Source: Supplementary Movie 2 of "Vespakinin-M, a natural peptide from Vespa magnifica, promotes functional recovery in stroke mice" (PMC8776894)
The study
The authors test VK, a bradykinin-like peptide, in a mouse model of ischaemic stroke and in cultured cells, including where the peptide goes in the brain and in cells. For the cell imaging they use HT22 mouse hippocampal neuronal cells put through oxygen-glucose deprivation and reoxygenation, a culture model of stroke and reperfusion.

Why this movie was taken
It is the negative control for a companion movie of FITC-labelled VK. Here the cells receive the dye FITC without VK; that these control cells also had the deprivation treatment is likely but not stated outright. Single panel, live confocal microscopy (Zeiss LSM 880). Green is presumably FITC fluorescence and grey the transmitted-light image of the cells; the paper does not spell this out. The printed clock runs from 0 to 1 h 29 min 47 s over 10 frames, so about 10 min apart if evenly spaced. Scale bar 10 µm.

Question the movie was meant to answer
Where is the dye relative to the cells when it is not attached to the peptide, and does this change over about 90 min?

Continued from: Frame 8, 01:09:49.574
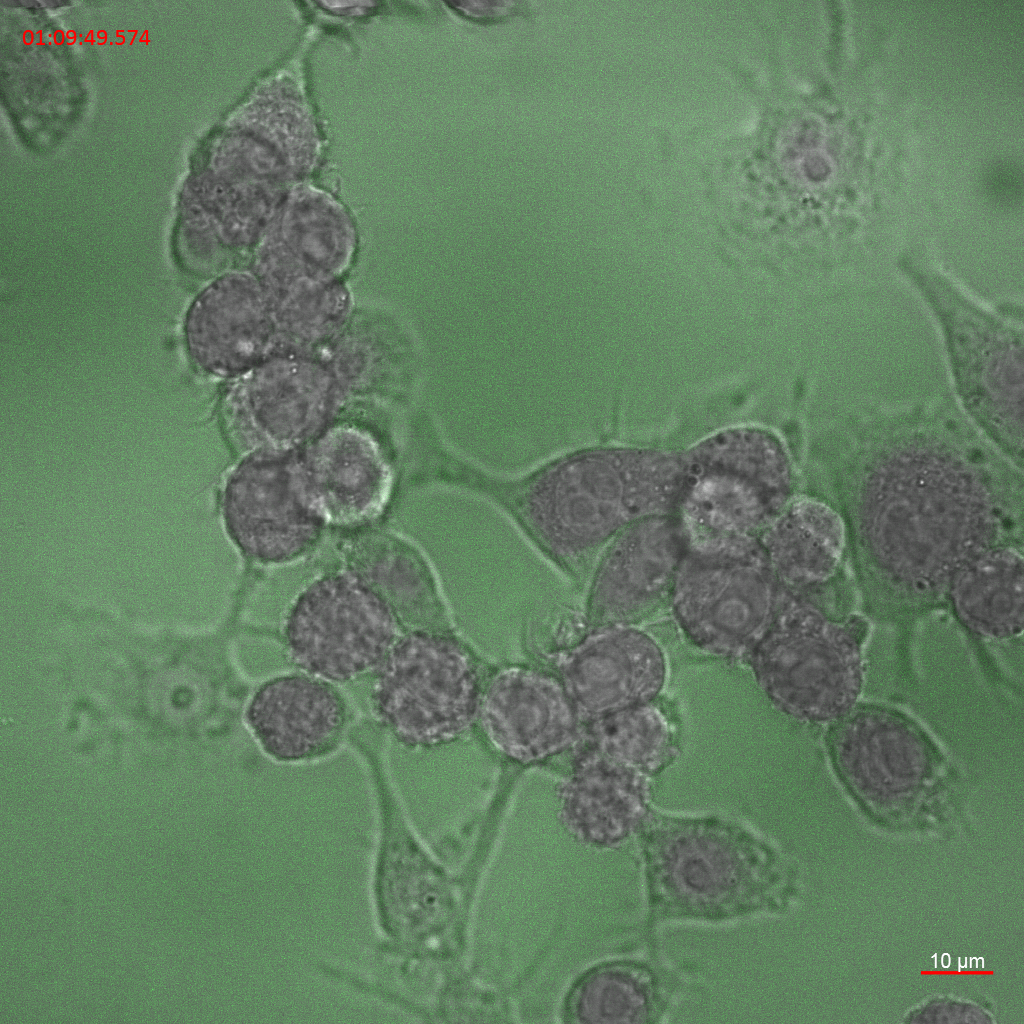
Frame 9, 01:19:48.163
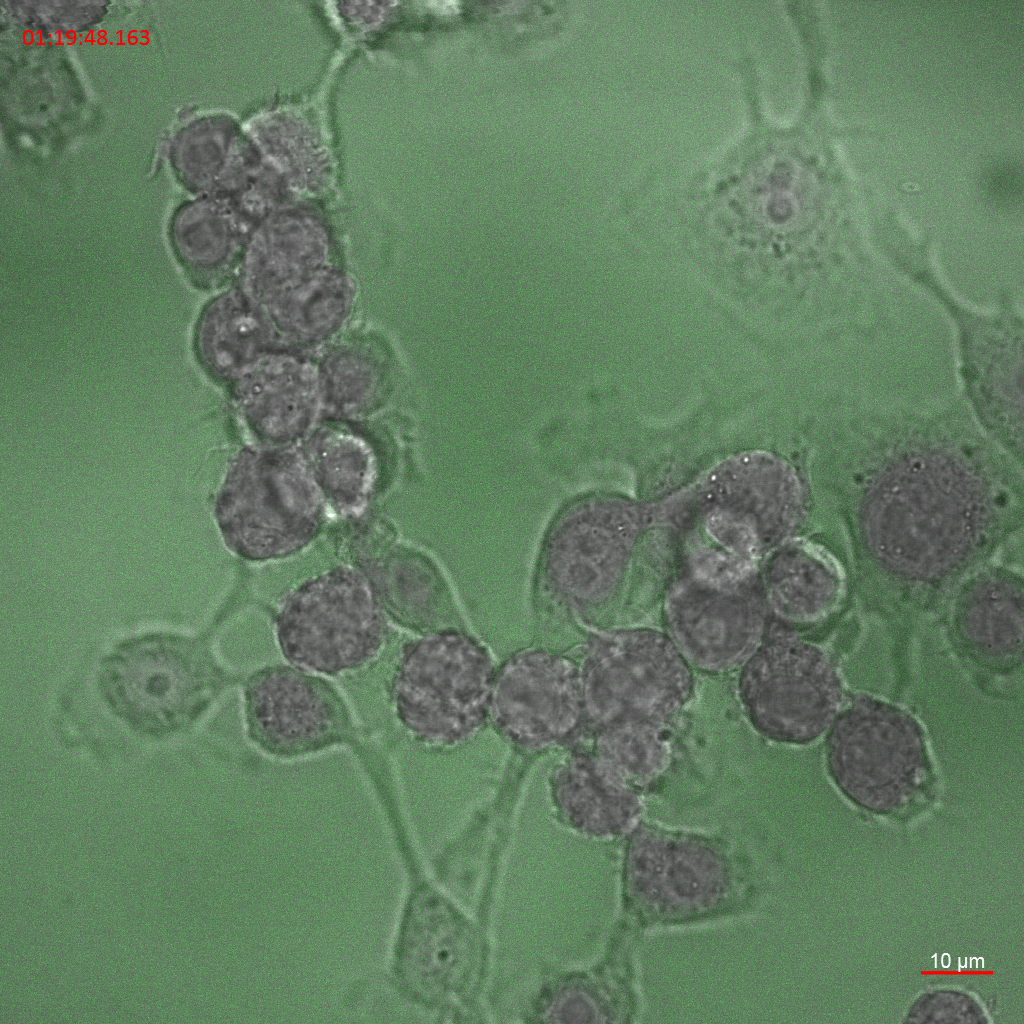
HT22 cells mostly contract over this interval, and their membranes still exclude FITC at about 80 min. The cell below the right cluster has drawn in its thin margin, and the lowest cell of the chain has retracted much of its skirt. The faint, skirted cell in the left cluster now has a firmer, more dye-poor body. A very flat cell just outside that cluster, joined to it by thin processes, has gained a clear edge, and its FITC signal has dropped from about 70% to 50% of the medium level. Actomyosin contraction and thicker cytoplasm probably explain this; recovering a dye-poor body argues against earlier leakage. The thin granular cell below the cluster has crawled further on but stays mostly dye-filled, so it remains thin.

The oval cell atop the right cluster has withdrawn its process from the left cluster, yet stays joined to its neighbour by a narrow neck. A stretched adhesive contact seems likelier than cytokinesis, since the two bodies were already side by side. The spindle-shaped cell beneath is no longer a distinct dye-poor body: it may have thinned or slid under neighbours, but damage cannot be excluded. At the left cluster's top, overlapping cells have resolved into compact bodies; regrouping probably explains this, as no division was seen.

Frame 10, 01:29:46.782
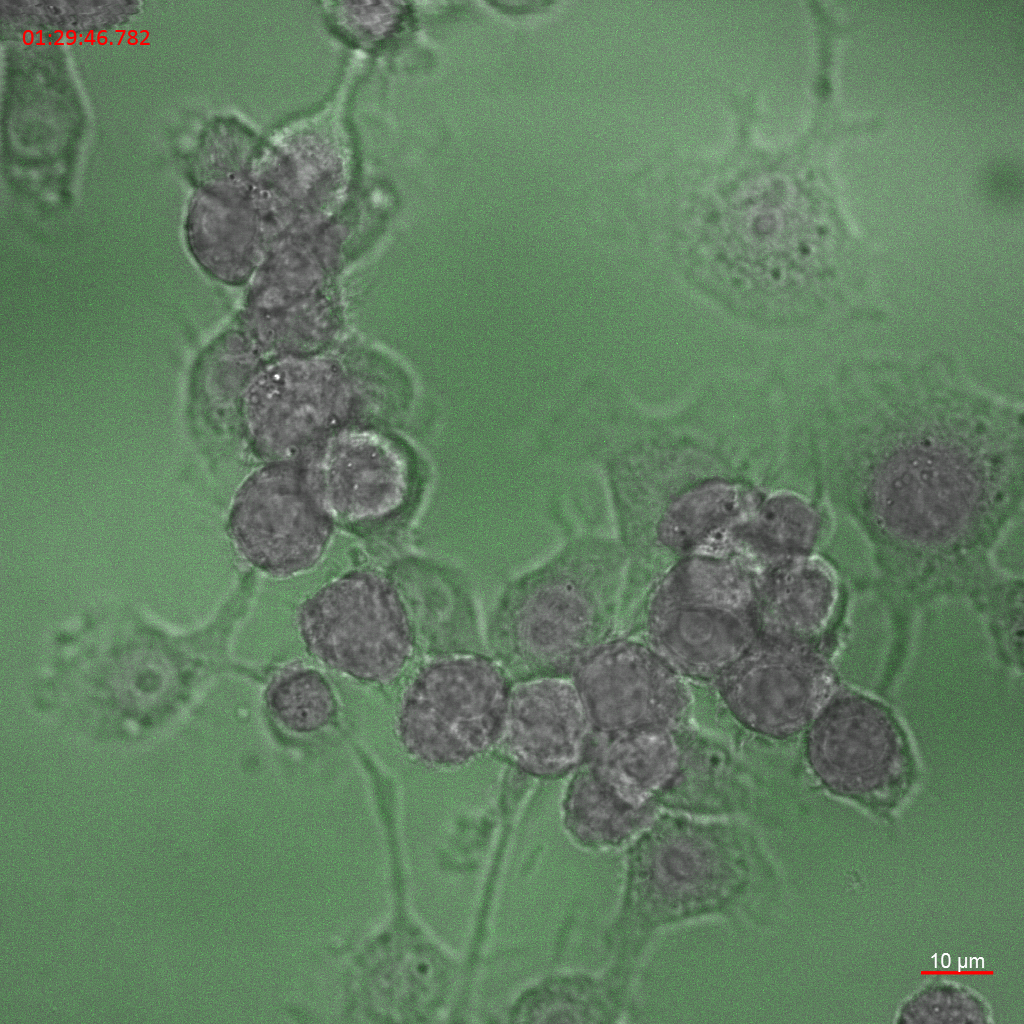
HT22 cells swing back toward spreading, and their membranes still exclude FITC at about 90 min, with no convincing rim signal or internal spots. The narrow neck at the right cluster has gone: the left partner has flattened to a dye-poor nuclear region within a broad skirt, consistent with a temporary adhesive contact. The large right cell, the lowest chain cell and several flank cells also thin at their margins, probably through actin-driven protrusion and new adhesion; the large cell's dye-poor centre has narrowed from about 19 to 16 µm.

Two compact bodies now lie where the neck's right partner was, beneath a faint, broad skirt. Regrouping is likely, since a second cell already overlapped that partner, but division between frames is possible. The small cell beside the chain has contracted, its dye-poor body now about 9 µm across against about 11 µm at 70 min; rounding or shrinkage could explain this, but its dye-poor body argues against rupture.

Over the movie, free FITC stays mainly extracellular as cells repeatedly spread and round up. Dye-poor cell area falls from about 23% to 16% of the field, so spreading gains on balance. Weak or quenched endosomal uptake, and filling of the thinnest cells, remain unresolved.

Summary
HT22 cells kept FITC mainly outside for about 90 min while crawling, regrouping and changing shape. The presumed FITC signal fills the medium, and thick cell bodies stay at about 5–6% of its level throughout, as expected for intact membranes facing a small, largely charged dye.

At 0 min most cells were rounded and clumped. By 20 min several had spread or contracted, and a flat cell had crawled from the left cluster. In the right cluster, cells overlapped and compacted, notably at about 50 min. In the left one, a pale round cell probably climbed over its neighbours, travelling about 20 µm between 30 and 70 min. Some spread cells rounded up at 60 and 80 min, while others spread at 70 and 90 min. The large right cell went from a round body about 22 µm across to a dye-poor centre of about 16 µm within a broad skirt, and dye-poor area overall fell from about 23% to 16% of the field. Actin-driven protrusion, actomyosin contraction and changing adhesion probably drive these cycles.

Thin cells looked dye-filled, but several regained dye-poor bodies on contracting. This favours medium entering the optical section over leakage. No cell clearly lysed or divided.

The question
Partly answered. Free FITC lies mainly outside the cells, and this did not visibly change over about 90 min. Every frame from 0 to 01:29:46 shows dye-poor thick bodies without convincing internal spots or sustained rim signal. The crevice streak at 49:52, about a quarter brighter than local medium, had faded by 59:50, so it was probably trapped or loosely held dye.

Weak surface binding could be hidden by bright medium, and acidic endosomes could dim any dye taken up. Thin cells remain ambiguous in a single plane. The movie therefore argues against strong uptake of dye alone. The companion FITC-VK movie shows granular deposits on or among the cells, more than twice as bright as the medium, that are absent here. They are present from its first frame, do not clearly increase, and lie among cells that are already well spread, so the two movies are not closely matched and cannot settle how much VK itself adds.

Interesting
1. Individual cells repeatedly spread and rounded, yet more were flat by 90 min. This could be re-adhesion after plating or recovery from deprivation. The shape changes are clear, the cause is not. Compare deprived and untreated cells with an actin reporter, with and without myosin II inhibition.

2. Some cells in the lower left cluster and chain were knobbly yet dye-poor, one at the bend from the first frames and others from about 20 min. This could be non-lethal blebbing, ruffling or early injury. I am moderately confident of the roughness, but cell identities are uncertain. Faster imaging with a membrane marker, annexin V and a far-red viability dye would separate these.

3. A flat cell with granules around its nucleus reached the upper right of the field by 40 min, and its nucleus moved roughly 25 µm between 50 and 90 min, with a long process behind it from 70 to 90 min. Migration is fairly certain; whether the process is a retraction tail or a neurite-like extension is not. Track whole cells and label tubulin and focal adhesions.

